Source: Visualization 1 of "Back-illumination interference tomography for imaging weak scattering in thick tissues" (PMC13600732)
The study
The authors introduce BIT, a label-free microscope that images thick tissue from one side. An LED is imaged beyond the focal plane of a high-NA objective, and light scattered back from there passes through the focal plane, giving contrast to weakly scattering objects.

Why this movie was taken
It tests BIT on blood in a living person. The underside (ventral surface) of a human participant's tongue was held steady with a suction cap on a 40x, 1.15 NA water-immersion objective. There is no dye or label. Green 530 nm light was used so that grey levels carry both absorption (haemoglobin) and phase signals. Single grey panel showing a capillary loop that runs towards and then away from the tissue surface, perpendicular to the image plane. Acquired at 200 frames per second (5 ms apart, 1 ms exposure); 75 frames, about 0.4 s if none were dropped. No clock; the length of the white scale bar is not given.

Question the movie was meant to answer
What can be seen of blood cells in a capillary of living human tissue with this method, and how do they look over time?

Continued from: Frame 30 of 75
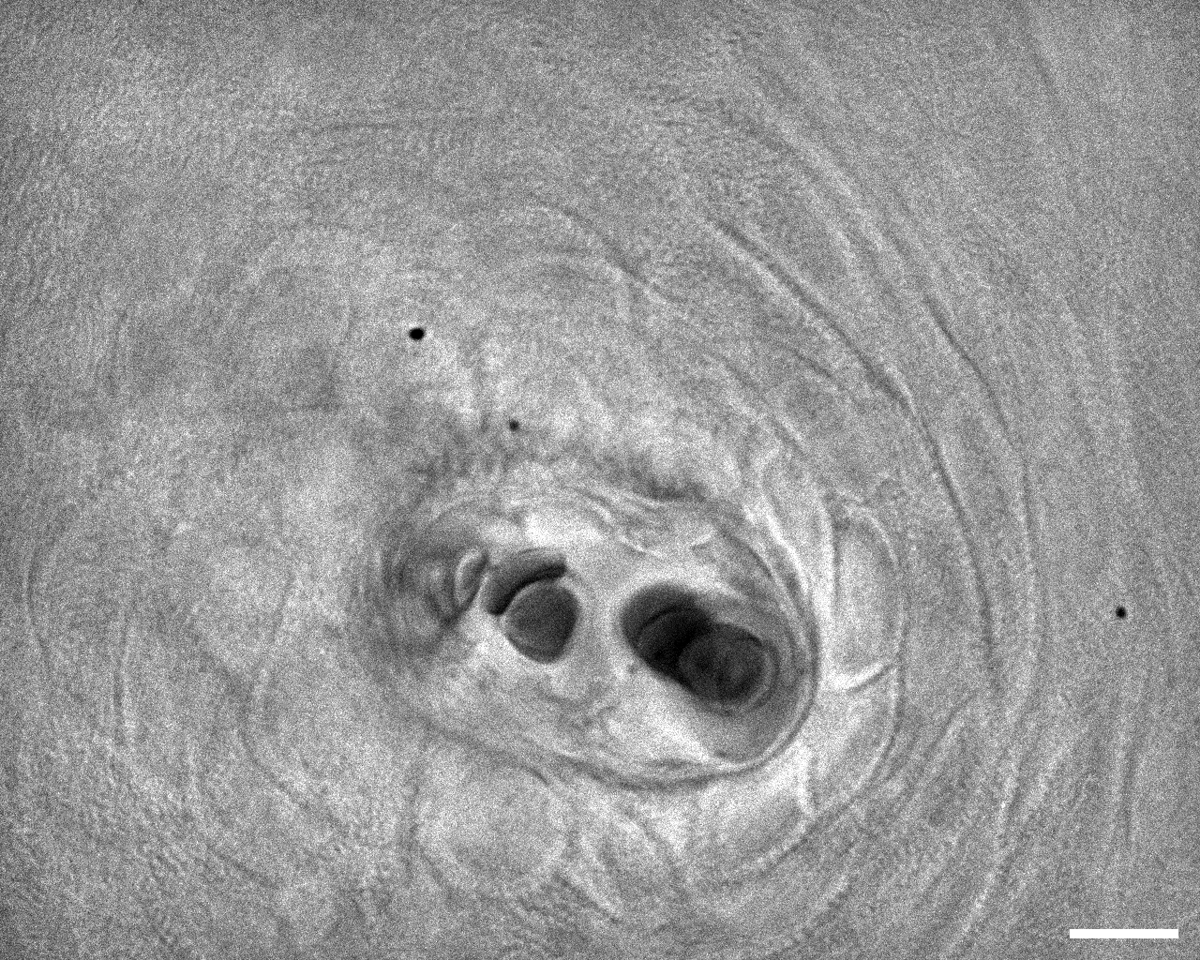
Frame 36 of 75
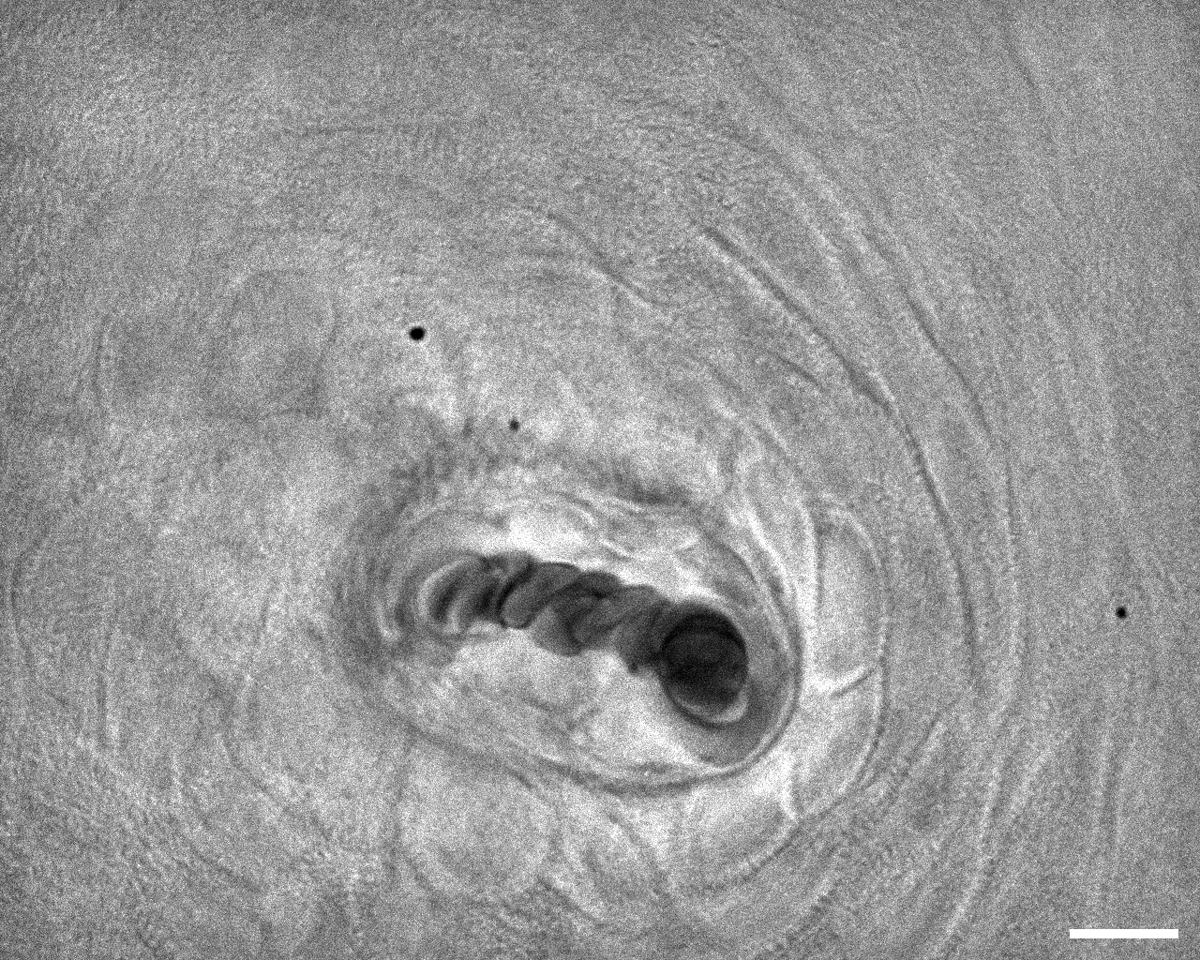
The loop packs its crest with red cells again: within 30 ms the column from the inflow limb becomes a continuous, rope-like train reaching the outflow bend. Its cells overlap obliquely and alternate from side to side, as in two-file flow; in simulations, crowded red cells can flow in more than one file in a tube only about a quarter wider than a cell (PMC5511268). Overlap in depth could exaggerate the zigzag.

The blood has slowed modestly, to about a third of a cell length per frame. The pair ahead folds together at the bend, then shrinks to a pale half-disc and fades. The plasma gap behind it narrows steadily, because the train's front advances faster than the pair moves sideways. This mirrors the gap's earlier widening and supports a geometric cause: the pair is turning downwards. The front also slows sideways as it reaches the bend. The epithelium drifts the same way, roughly a tenth as fast.

In the inflow limb, oblique plates peel off and a dark round profile re-forms behind them, so supply continues without a visible gap.

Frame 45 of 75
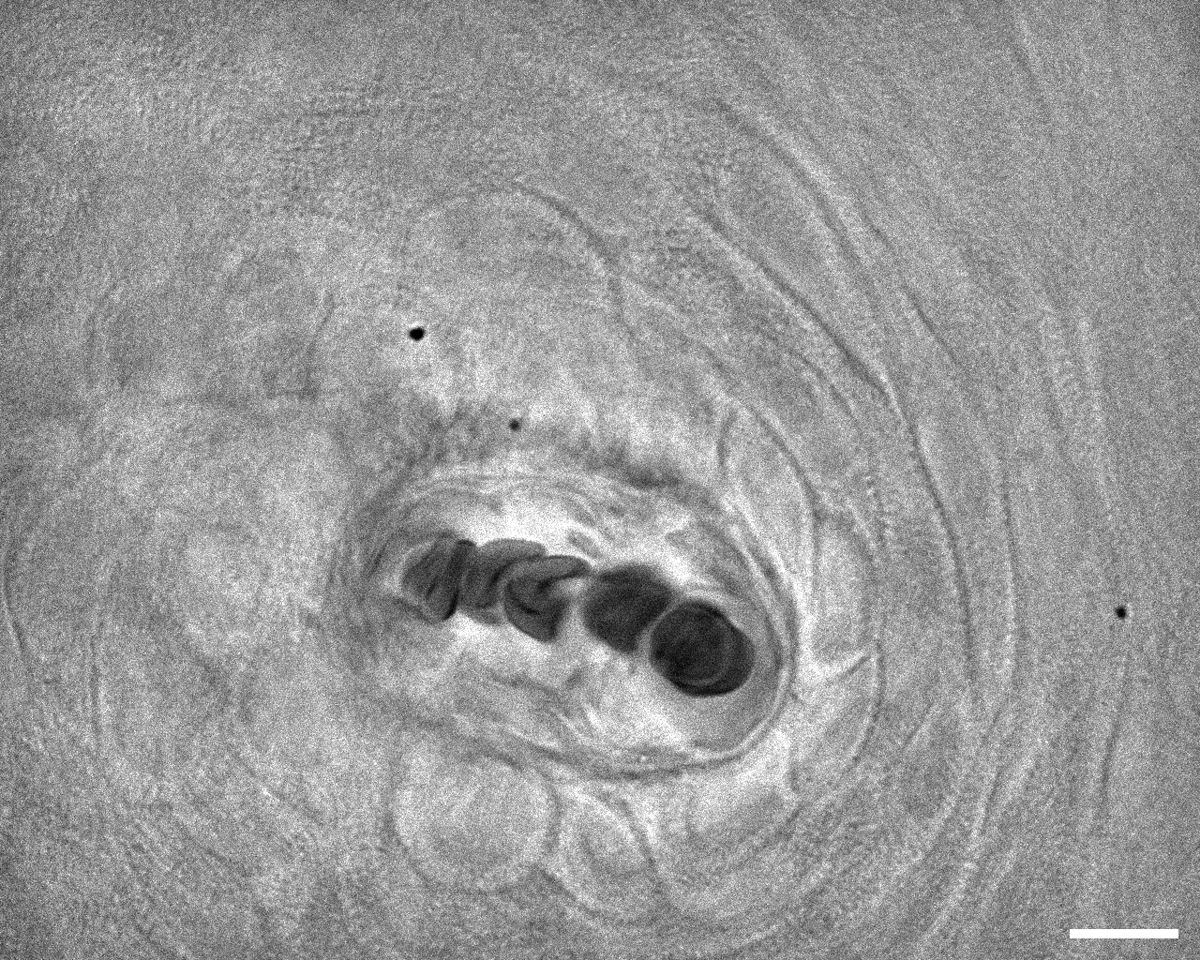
The loop carries a coin-like stack of red cells across its crest. Fine parallel lines leaving the inflow limb open within about 10 ms into distinct oblique plates, which keep their order to the outflow bend. This supports several stacked discs, not one folded cell, as the source of such lines; crowding alone could produce the stack, and adhesion between cells cannot be judged here. The cells also share one tilt, so the two-file zigzag was a passing arrangement.

They advance by about a third of a cell length per frame, the same pace as in the last note, apart from one doubled step early on that the epithelium shares and is probably a missing frame. New tissue contours suggest a small change in depth.

The last cell folds into a hook with a thin rearward tail as plasma opens behind it, probably bent by shear or seen at a new angle. Next, a broad, dark, smooth-edged mass leaves the inflow limb. Its strong absorption favours overlapping red cells over a white cell, which lacks haemoglobin; a ringed, round profile already replaces it.

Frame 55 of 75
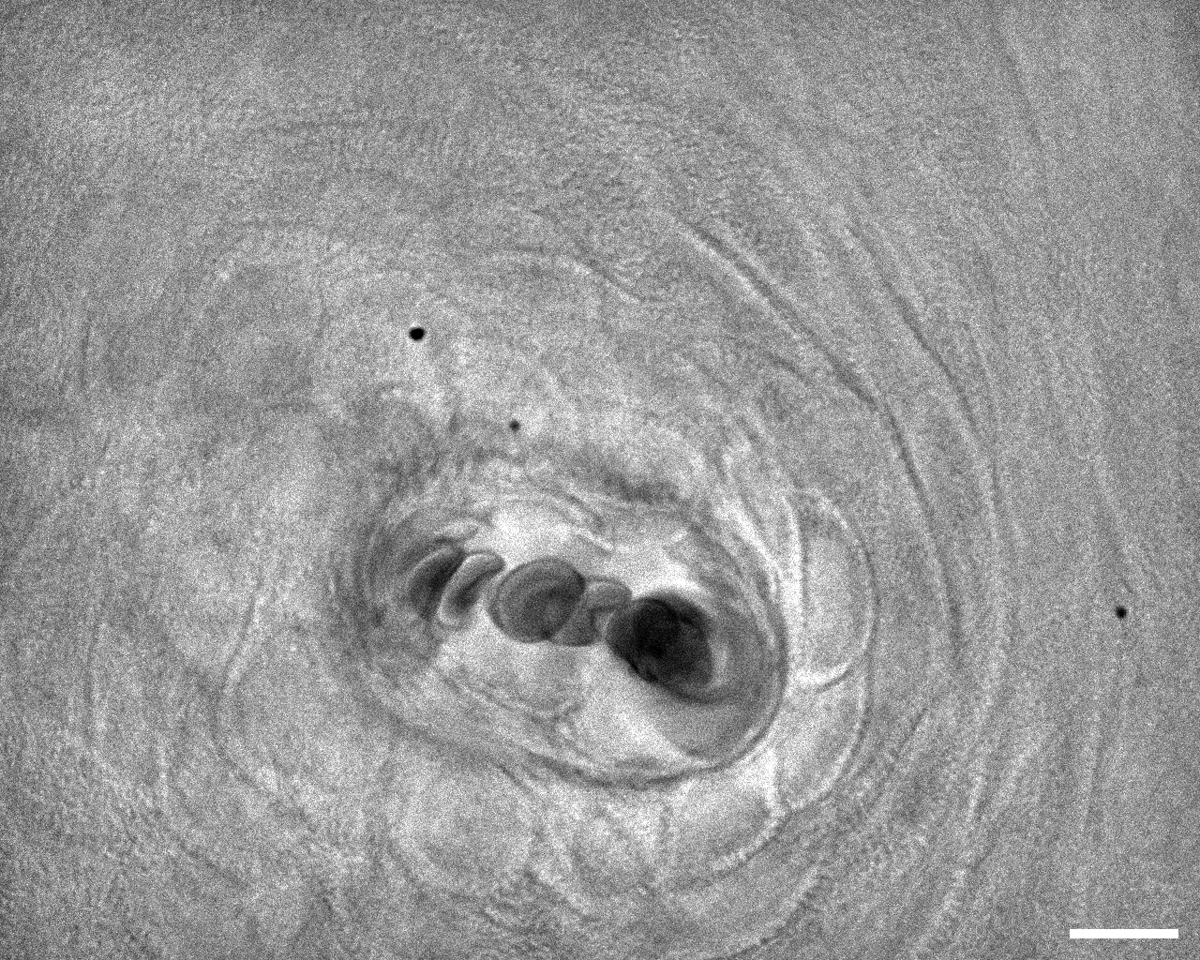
The blood slows gently as it crosses the loop. Red cells cover a little over a third of a cell length per frame at first and slightly more than a quarter by the end. The first step looks twice as long, but that is probably a missing frame. The epithelium drifts too little to explain the decline, although its changing contours suggest a focus shift, which could slightly alter the apparent speed. Probably driving pressure is falling after a pulse, but rising downstream resistance would look similar.

Supply continues despite the slowing: after two short plasma gaps the crest refills with an overlapping train, and the inflow limb stays dark.

The broad dark mass from the last note becomes a rounder, paler profile with curved inner folds, then splits at the outflow bend into two tilted plates and leaves one small oval. This favours two overlapping red cells and weakens the white cell alternative. The tailed hook ahead of it crumples at the bend and disappears. Now two slender bent cells enter the bend, while a rounder one with an inner arc follows, so neighbours still differ in shape or tilt even in slower flow.

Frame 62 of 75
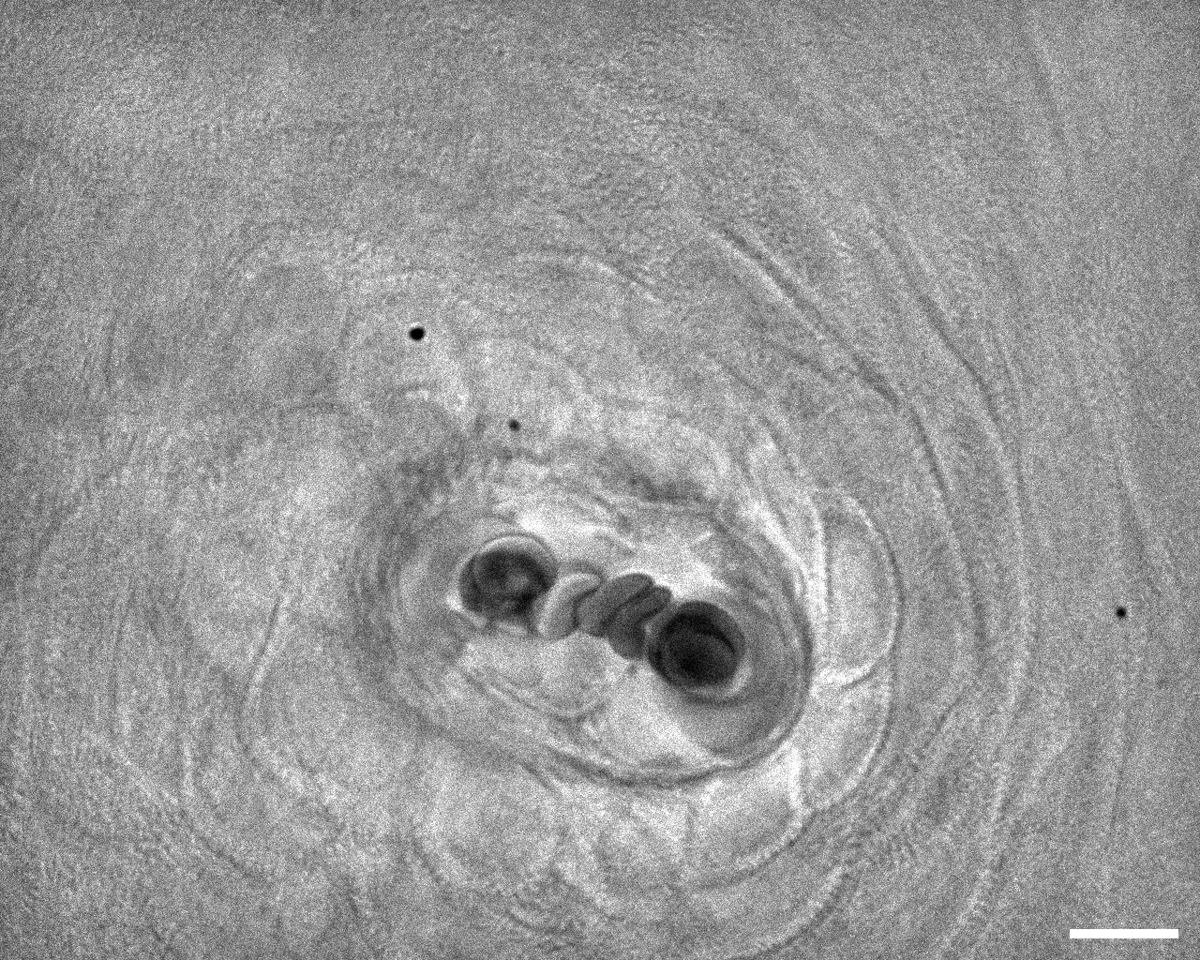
The loop's blood holds a slow pace instead of continuing to decelerate. After one larger step, which the epithelium partly shares and could be a dropped frame, red cells advance about a fifth of a cell length per frame. The tissue drifts against the flow, so true speed is nearer a quarter. A low phase between pulses would fit, but so would raised downstream resistance.

A small pale cell shows how readily one red cell changes form: it bends into an angular S, becomes a slender bean, then a thin crescent at the outflow bend before vanishing within about 30 ms. Bending by shear and rotation probably both contribute.

The dark, lobed group behind it gathers into a round profile at the outflow bend, unlike the earlier groups that became narrow plates. Probably its cells now overlap along the viewing axis as they start down, so edge-on tipping there is not a rule. The inflow limb feeds fresh parallel plates onto the crest, so supply persists despite slower flow.

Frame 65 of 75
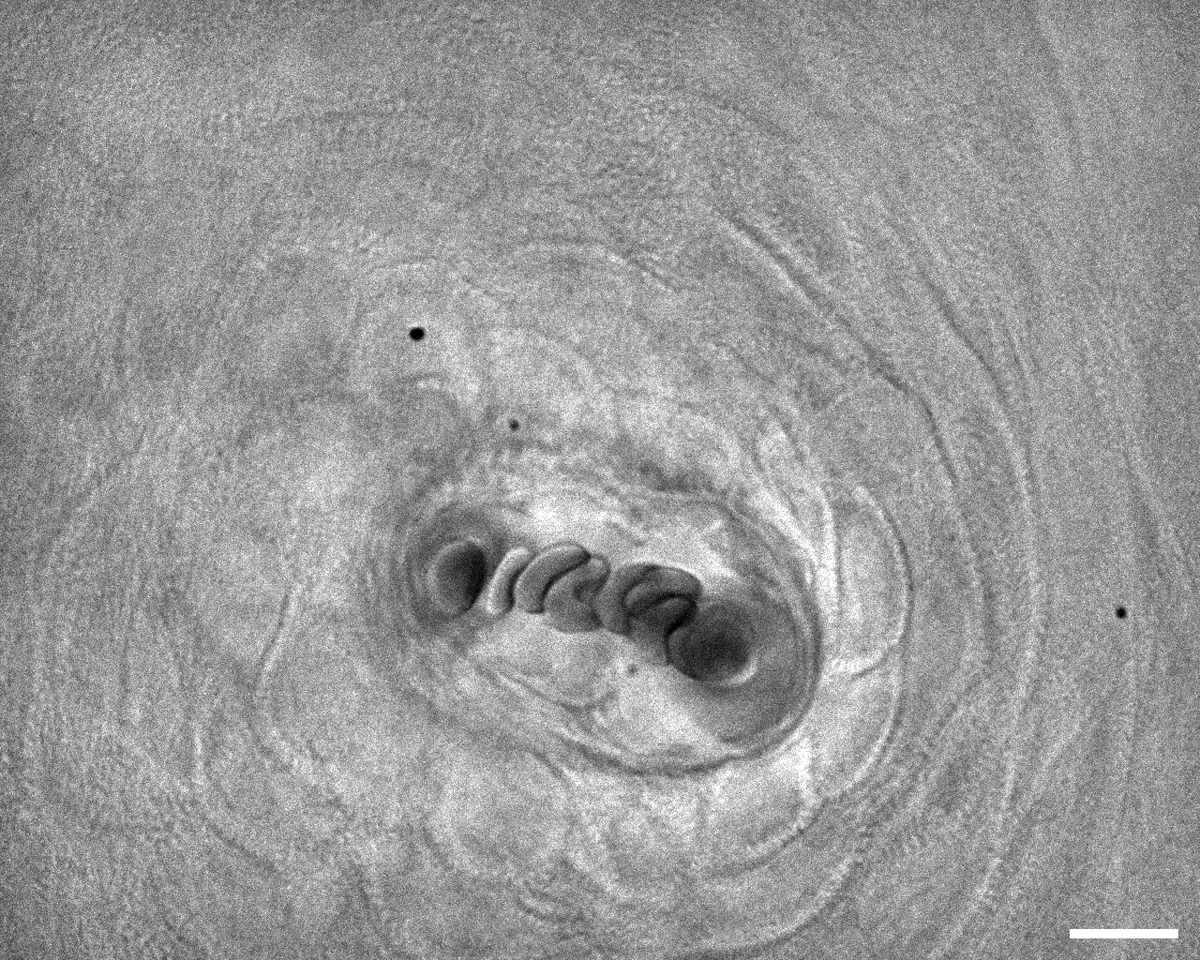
The loop keeps its slow pace while a column of red cells unpacks onto the crest. Cells advance about a fifth of a cell length per frame as the tissue drifts the opposite way, so true flow is again near a quarter, about half the fastest speed seen earlier. Fifteen milliseconds without recovery still cannot separate a low pulse phase from raised downstream resistance.

In the inflow limb, the very dark round profile splits into overlapping plates that move off, uncovering a smoother, paler round cell. Darkness falls as the cells spread apart, which again supports summed absorption along a stacked column.

Cells on the crest separate slightly: a pale one narrows to a slender crescent, while a follower opens into a hooked outline, so bending or rotation continues even in slow flow.

At the outflow bend, the gathered group shrinks to one small oval within a diffuse grey halo. Probably its companions have descended and now absorb out of focus.

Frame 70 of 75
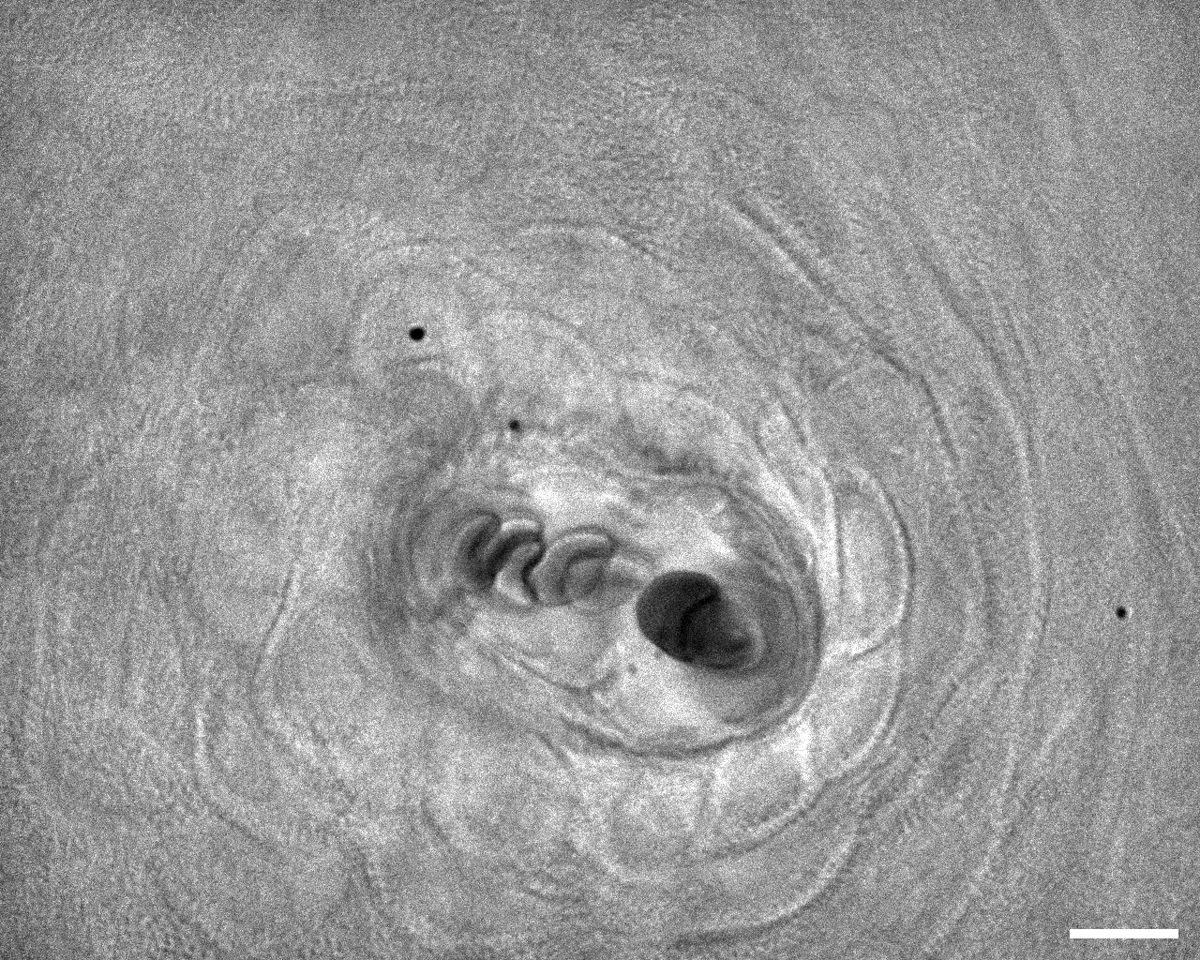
The loop's blood is picking up speed again. After one larger step, which could be a dropped frame, red cells cover about a quarter and then a third of a cell length per frame, while the epithelium drifts mostly across the flow. The slow phase was therefore temporary, which argues against a lasting downstream blockage. A pressure pulse remains plausible, but the movie is shorter than a typical resting heartbeat and cannot confirm one.

In the inflow limb, a ringed profile darkens within about 10 ms into a smooth, nearly black disc, then shows a seam and a paler crescent behind it. Probably a stacked column rises in line with the view and begins to tilt apart at the bend; its strong absorption does not suggest a white cell. A paler space opens ahead of it because cells on the crest move sideways about twice as fast, as in the earlier geometric gaps; it is mostly plasma, but a faint cell trails into it.

At the outflow bend, the slender pair fades and the next cells narrow into curved plates, again probably tipping edge-on.

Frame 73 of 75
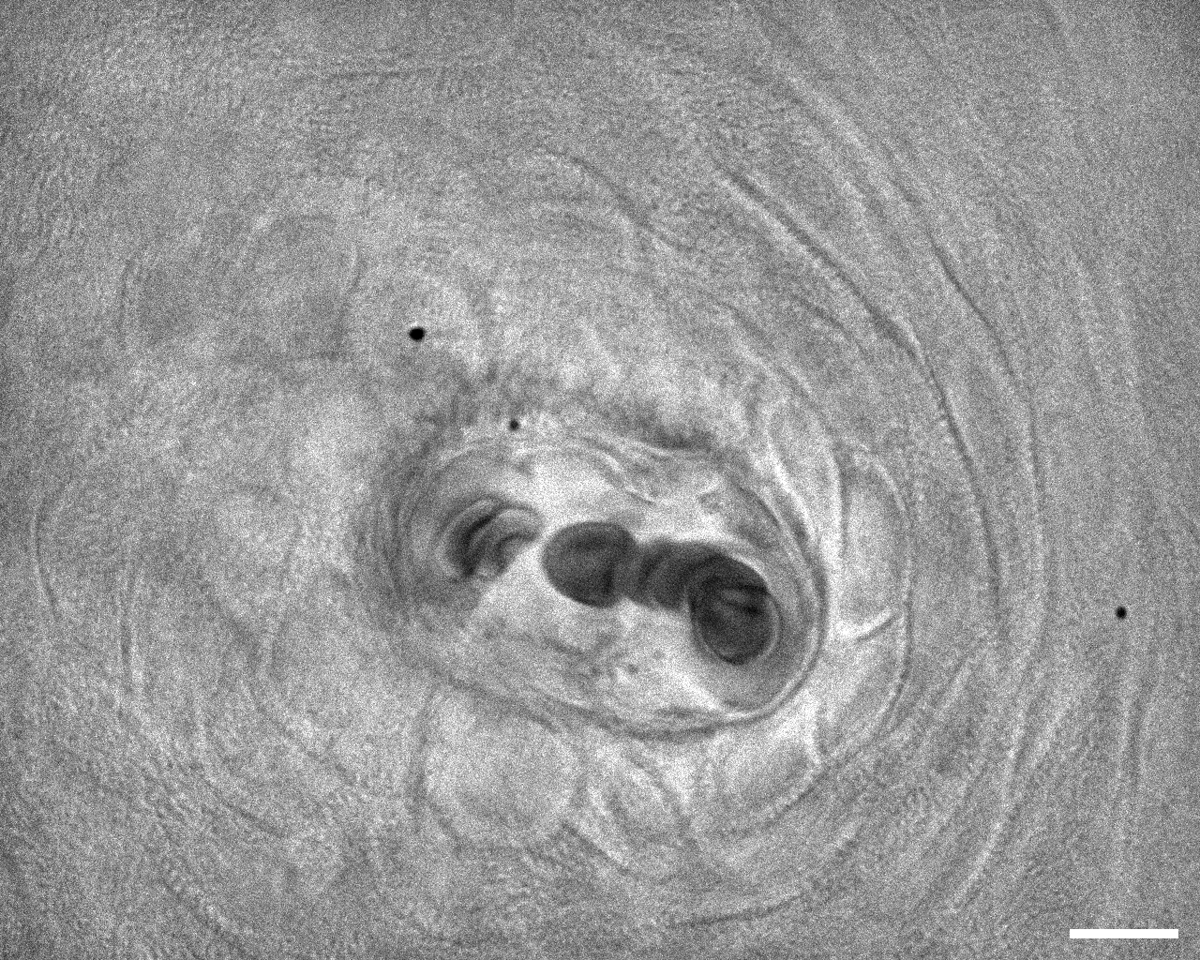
The loop completes its recovery to nearly the earlier fast pace while it unpacks another column of red cells. The lead cells move about a quarter of a cell length in the first step and almost half in the last, while the epithelium drifts mainly across the flow. Part of this gain is geometric, as they leave the climb for the crest, but cells farther along also cover a third or more per frame, so blood itself is probably still quickening.

Within 15 ms the near-black disc becomes a smooth, paler oval trailed by oblique plates and a ringed, round profile in the inflow limb. This again fits a stack whose summed absorption falls as its cells spread; the oval's faint inner fold may mark two overlapping cells.

The faint cell ahead of the oval becomes visible as a pale ringed disc. It folds against its neighbours as they reach the outflow bend and narrow into curved plates, so it is soft like them and probably a red cell presenting little absorbing depth.

